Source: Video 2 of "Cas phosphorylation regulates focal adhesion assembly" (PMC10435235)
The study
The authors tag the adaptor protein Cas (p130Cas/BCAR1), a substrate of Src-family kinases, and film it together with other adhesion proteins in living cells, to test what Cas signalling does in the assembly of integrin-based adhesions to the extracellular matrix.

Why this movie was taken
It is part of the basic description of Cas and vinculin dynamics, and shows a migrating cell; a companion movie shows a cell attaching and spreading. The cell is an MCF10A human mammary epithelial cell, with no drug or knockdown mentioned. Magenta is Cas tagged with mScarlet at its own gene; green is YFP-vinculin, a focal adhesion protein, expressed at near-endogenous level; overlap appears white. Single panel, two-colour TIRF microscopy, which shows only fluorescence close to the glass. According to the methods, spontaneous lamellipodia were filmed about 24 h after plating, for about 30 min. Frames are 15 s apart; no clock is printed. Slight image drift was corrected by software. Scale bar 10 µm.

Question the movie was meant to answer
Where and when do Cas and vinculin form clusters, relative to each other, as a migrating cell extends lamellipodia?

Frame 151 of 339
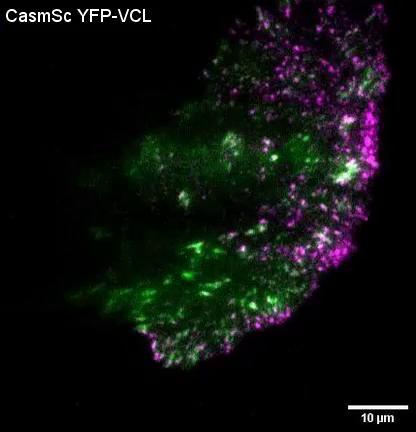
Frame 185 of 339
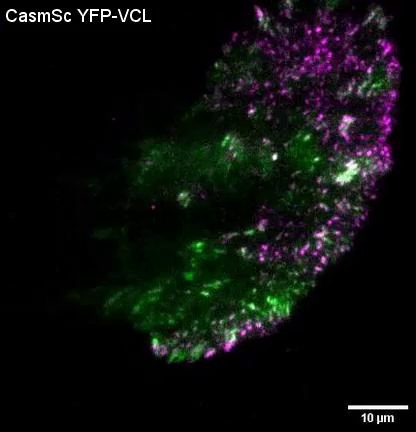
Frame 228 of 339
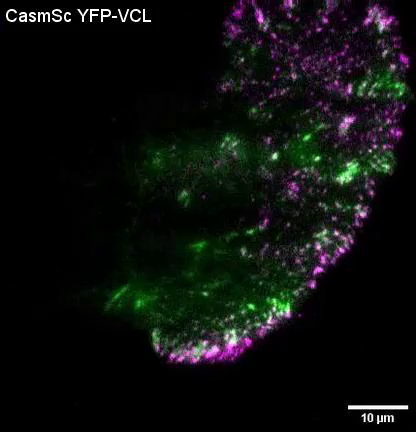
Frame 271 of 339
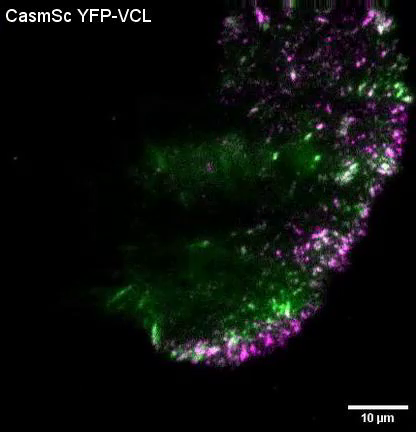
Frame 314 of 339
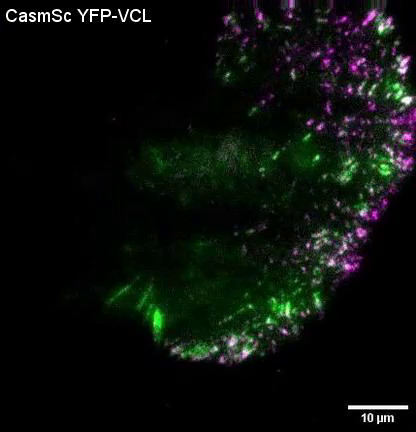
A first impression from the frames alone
Local reversal of the Cas-to-vinculin order: outer streaks are vinculin-rich and inner ones hold more Cas. Frames: around frames 182-230 the streaks farther from the edge look mixed, while those nearer the edge are vinculin-dominated with little Cas. If distance from the edge stands for contact age, this is opposite to the usual pattern of Cas at the rim and vinculin behind. By frames 259-336 the patch is a row of separate streaks, with a mixed one at the extreme corner. Inference: a high-tension or slow corner may recruit vinculin almost at once, or Cas may leave young contacts early and re-enter older ones. Diffuse vinculin near the glass could inflate the outer signal early on, but not the later discrete streaks.

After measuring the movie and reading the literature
Vinculin-rich outer adhesions, but Cas still came first
At one corner of one crawling cell the adhesions nearest the edge end up holding relatively more vinculin than the older ones behind them, yet Cas still reached these sites first, so the order of assembly is not reversed; a slowing cell edge is the likeliest but unproven reason.

New adhesions in these cells normally carry Cas before vinculin, so the outermost contacts should be Cas-rich. The first reader saw a corner where this seemed reversed.

The late spatial part is real. In the last 40 frames the patch is a row of streaks, and after local background subtraction Cas/vinculin rises inward (rho +0.65 to +0.68, p 0.01-0.02, 13 streaks), while 184 other clusters on that side show the usual gradient (rho -0.40). Only the region just above, in the same lobe, behaves alike. Drift, channel offset and saturation are too small to explain it. At frames 201-244 the trend is not significant, and until about frame 219 a Cas-rich rim still lies outside the patch.

A reversed order of assembly is not supported, by the reader's own refutation test. A kymograph shows Cas sweeping outward with vinculin behind it. At a fixed grey level vinculin leads in 0 of 13 patch sites, early Cas is higher in 12 of 13, and the median half-maximum lag is 45 s, as at 130 other sites. Against this, half-maximum lags are negative at 2 of 13 sites, or 4 of 13 in another picking. Display scaling limits the fixed-level test. The source reports 45-60 s overall and itself plots negative single-site lags.

Why the gradient inverts is untested. The patch edge stops at about frame 219 as the Cas rim fades, and two rows not clipped by the border agree. Over 72 band-windows of this cell, slower edges have flatter gradients (rho -0.39) and a less Cas-rich outer zone (rho +0.54). But the late patch itself was excluded from that test because it reaches the border, its one inverted window was at a fast edge, only 6 of 24 slow windows invert, and speed is confounded with time. A late inversion also appears in 2 of 3 two-colour cells (Video 8 collagen; weakly Video 1), not on fibronectin; edge speed was not measured there. I infer that without new Cas-rich contacts outside, vinculin-loaded ones become outermost (about 55%).

Inner streaks keep Cas, which fits an earlier statement that Cas persists through adhesion life. In 3 of 9 traced sites Cas peaks, dips or pauses and rises again, but the first peak may be the passing rim.

The source already states that vinculin remains after Cas departs. What is left is a small, single-cell variant of a known sequence.

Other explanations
1. Vinculin first or at once in this corner: about 5%. For: 2 of 13 or 4 of 13 negative half-maximum lags. Against: 0 of 13 at a fixed level, early Cas higher in 12 of 13, lags of 6 exposures (90 s) in some vinculin-rich outer streaks; negative half-maximum lags arise where later growth sets the maximum.
2. Cas leaves young contacts early and re-enters older ones: about 12%, may coexist with the best explanation. For: (388,95) shows a bleach-corrected Cas peak near 10 min, a fall, then a joint rise with vinculin; (399,93) and (407,101) show a smaller first bump, 3 of 9 traced sites. Against: the first peak may be the passing lamellipodial rim and shrinks on background subtraction; fixed ROIs, no object tracking; bleach correction multiplies late Cas by up to 1.56.
3. Diffuse vinculin near the glass: contributes to the f144-244 look (gradient not significant after subtraction), but the late streak gradient survives subtraction.
4. Image border hiding a thin late Cas rim: cannot be excluded after about f261. It does not affect streak-to-streak ratios.
5. Local heterogeneity by chance: n=13 in one lobe of one cell; cannot be excluded.
6. High tension at the corner: no force or myosin data; untestable here.

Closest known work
Nearest: PMC10435235 (opened, source): same probes and cell line; Cas first, vinculin remains after Cas departs. Left as new: only that the late Cas/vinculin gradient can run inward in one lobe of a migrating cell, and late in 2 of 3 two-colour cells tested.
PMC3901934 (opened, passages): Cas binds vinculin, its localisation partly depends on vinculin, and it "is recruited early to the newly formed adhesions and persists throughout their lifetime"; same as Cas kept in older streaks. No edge gradient in the passages read.
PMC8009661 (opened, passages): talin, vinculin and paxillin timing in nascent adhesions with edge speed as a feature; no Cas in the passages read.
PMC5092051 (opened, passages): SOCS6/Cullin 5 act on phospho-Cas in front adhesions of MCF10A; a possible route for local Cas loss, not this pattern.
PMC8266394 (opened, passages): Cas and BCAR3 in leading-edge adhesions; no Cas-vinculin timing in the passages read.
PMC2956669 (opened, passages): Cas signalling shortens adhesion lifetime, paxillin-marked.

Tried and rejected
Temporal reversal: rejected by per-site timing against 130 other sites, with the exceptions listed. Drift, misregistration, saturation: too small. Uniform bleaching: cannot make a within-frame gradient. First mosaic covered mostly rows below the patch and was not used. First speed test crashed on empty rows, rerun in a check. All-cluster analysis of Video 8 collagen included diffuse central Cas; restricting to vinculin-positive clusters lowered late rho from +0.40 to +0.21-0.27, and in Video 8 fibronectin from +0.15 to -0.11 at f168. Not done: true streak tracking, edge speed in the other movies, gradient against speed in the late patch (border).

